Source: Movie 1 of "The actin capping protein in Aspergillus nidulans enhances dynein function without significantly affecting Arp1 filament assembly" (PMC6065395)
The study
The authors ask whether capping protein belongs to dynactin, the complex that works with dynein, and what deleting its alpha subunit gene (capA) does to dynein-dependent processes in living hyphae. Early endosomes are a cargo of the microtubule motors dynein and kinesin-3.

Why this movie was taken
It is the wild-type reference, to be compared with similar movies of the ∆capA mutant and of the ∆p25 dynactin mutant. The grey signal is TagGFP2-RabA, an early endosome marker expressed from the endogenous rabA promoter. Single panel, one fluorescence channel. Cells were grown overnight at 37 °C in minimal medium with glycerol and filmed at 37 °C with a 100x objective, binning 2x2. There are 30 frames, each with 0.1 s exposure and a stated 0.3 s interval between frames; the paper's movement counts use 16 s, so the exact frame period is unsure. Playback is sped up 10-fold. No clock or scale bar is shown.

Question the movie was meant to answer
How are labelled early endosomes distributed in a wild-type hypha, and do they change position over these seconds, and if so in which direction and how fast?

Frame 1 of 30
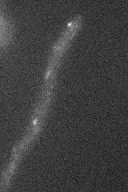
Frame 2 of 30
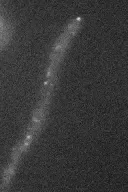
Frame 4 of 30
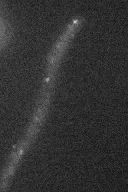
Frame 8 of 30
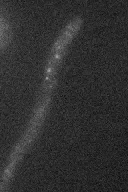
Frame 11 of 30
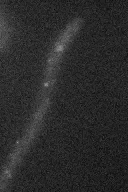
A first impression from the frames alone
The 'paused' mid-hypha endosome may move in a sawtooth: slow tipward creep, then an abrupt rearward reset. Seen: the punctum creeps tipward in frames 2-4, steps back about a third of a hypha width in frame 5, creeps tipward again through frames 6-8 in shortening steps, then is found almost half a width back in frame 9. It stays nearly still to frame 11, and a punctum then sits about half a width tipward in frame 12. The earlier notes treated this as an essentially paused vesicle, but the displacement is ordered rather than random. Inference: a kinesin-3/dynein tug-of-war with dynein winning suddenly, an elastic tether (ER, mitochondrion or cortex) stretched and released, or sliding or buckling of the microtubule that carries it. Two cycles are few, and a neighbour present in frame 8 makes the second reset less certain than the first.

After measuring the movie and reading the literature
Mid-hypha endosome jiggles; sawtooth order not established
One bright endosome mid-way along a fungal hypha really does shuffle back and forth by up to half the hypha's width, but only two "slow forward, sudden back" cycles were seen, one of them possibly a different endosome, so nothing beyond ordinary back-and-forth transport is shown.

Only one endosome in one wild-type hypha shows this, for two cycles, and the tests that would give a cause (labelled microtubules, motor mutants, faster imaging, more hyphae) cannot be run on these movies. The order itself fails over the finding's own time span.

What is seen: a bright early endosome sits on the flank where the hypha straightens. Earlier notes called it paused. Sub-pixel tracking shows it moves tipward 1.8 and 1.6 px, back 4.6, tipward 3.3, 2.0 and 0.8, then is found 6.4 px back in frame 9, staying within about 1 px to frame 11. Errors are about 0.1 px and the frame does not drift. The first reader's positions are right, and the endosome is not still.

What fails is the rule. Frame 12 is an 8 px tipward jump, larger than either reset. Frames 14-17 go rearward in stages; 17-19 go tipward quickly. Over frames 2-9 the asymmetry is suggestive (skew p 0.06-0.17; joint p 0.01, chosen after the fact); over frames 2-13 it is gone. Only the frame-5 reset is clean. In frame 8 the spot dims beside a broader neighbour and frame 9 holds one broader spot: width suggests a swap, flux suggests continuity. A retrograde endosome does arrive at this place by frame 17, so replacement is possible here. Another wild-type spot nearer the tip appears to do the reverse, one quick tipward step and a slow rearward drift.

Two-step creep followed by a rearward step of 4 px or more occurs twice in this track, in 0 of 3 ∆p25 tracks and 0 of 15 ∆capA tracks; at 2.5 px, 2 of 15 ∆capA tracks show it once. The ∆p25 spots fit a motor-driven cause but are few and nearer the tip.

The best account is ordinary: an endosome making short runs and reversals during a motor-engaged pause, inferred from axial motion and motor-like speeds, given an estimated pixel size and uncertain frame period. The paper says dynein overpowers kinesin-3 and reverses endosomes, but its kymographs and counts stop about 7 µm from the tip, short of this endosome. Supplemental Fig. 8 scores only tip accumulation. Nearest known: reconstituted dynein/kinesin-3 vesicles with runs, pauses and reversals; paused mammalian endosomes jiggle and fungal endosomes pause and turn. Tether, microtubule sliding and asymmetric tug-of-war cannot be separated with one unlabelled track.

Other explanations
1. Identity swap for the second reset (neighbour at y 70 in frame 8 lands at 84; the sharp spot leaves). FOR: width 1.40 neighbour, 0.89 sharp spot, 1.26-1.42 on arrival; one compact spot fewer in frame 9; a retrograde endosome goes from y 73 to about 85.6 in frames 16-17. AGAINST: 6.4 px is shorter than 14 px; earlier flux (970-1280) matches frame 9 (1200). About 45% for that step; it does not explain frame 5.
2. True sawtooth from asymmetric tug-of-war. FOR: frames 2-9; the tipward creep in frames 19-22. AGAINST: frame 12, staged rearward motion in frames 14-17, opposite-shaped spot near row 50, p-values over frames 2-13, 0 of 18 mutant tracks. About 10%.
3. Elastic tether or microtubule sliding/buckling. FOR: steps shorten in frames 6-8; positions near y 77-78 and 84-85 recur. AGAINST: the first leg barely slows (1.8, 1.6); little perpendicular motion; no track label. About 10%.
4. Passive confined jitter. Unlikely for 0.6-1.1 µm hops, not formally excluded. Drift and localisation error are excluded by measurement. About 5%.

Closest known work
Nearest: PMC10662051 (opened at passages): dynein plus kinesin-3 vesicles in vitro show runs, pauses and reversals, with transient tug-of-war in pauses. Same motor families and behaviour; reconstituted, and no repeated slow-forward/fast-back cycle in the passages read.
PMC12937800 (opened at passages): pauses of Rab6 vesicles and Rab5 endosomes in human cells are motor-engaged back-and-forth jiggling with occasional slips in the transport direction, argued to be inconsistent with a symmetric tug-of-war. Same kind of behaviour, different organism.
PMC4148197 (opened at passages): review of fungal endosome motility; endosomes pause, are reversed by single dyneins, and can hop between antiparallel microtubules. Same system, no sawtooth in the passages read.
PMC3167862 and PMC3431353 (abstracts only): short-range dynein movement; tug-of-war with soft linkers.
Left as new: only the ordered cycle, which the data do not establish.

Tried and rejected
Drift (less than 0.6 px) and localisation noise (simulated spots) rejected as causes. Step-skew, step-count and permutation tests give no order over frames 2-13. Flux and width identity tests for frames 7-9 conflict. Other slow spots in the same hypha were followed: none shows the two-cycle pattern, one shows the opposite shape; the tracker lost the faint spot near row 66 and mislinked the tip spot, so those two are not used. Pattern count on 18 mutant tracks; several short ∆capA tracks do move 2-6 px per step, so ∆capA is not still, and its hops may be mislinks. A fit in frames 23-24 failed. Searches for sawtooth, oscillating or snap-back paused endosomes found no match. Cannot be run here: faster imaging, labelled microtubules, kinesin-3 or dynein mutants, more wild-type hyphae.

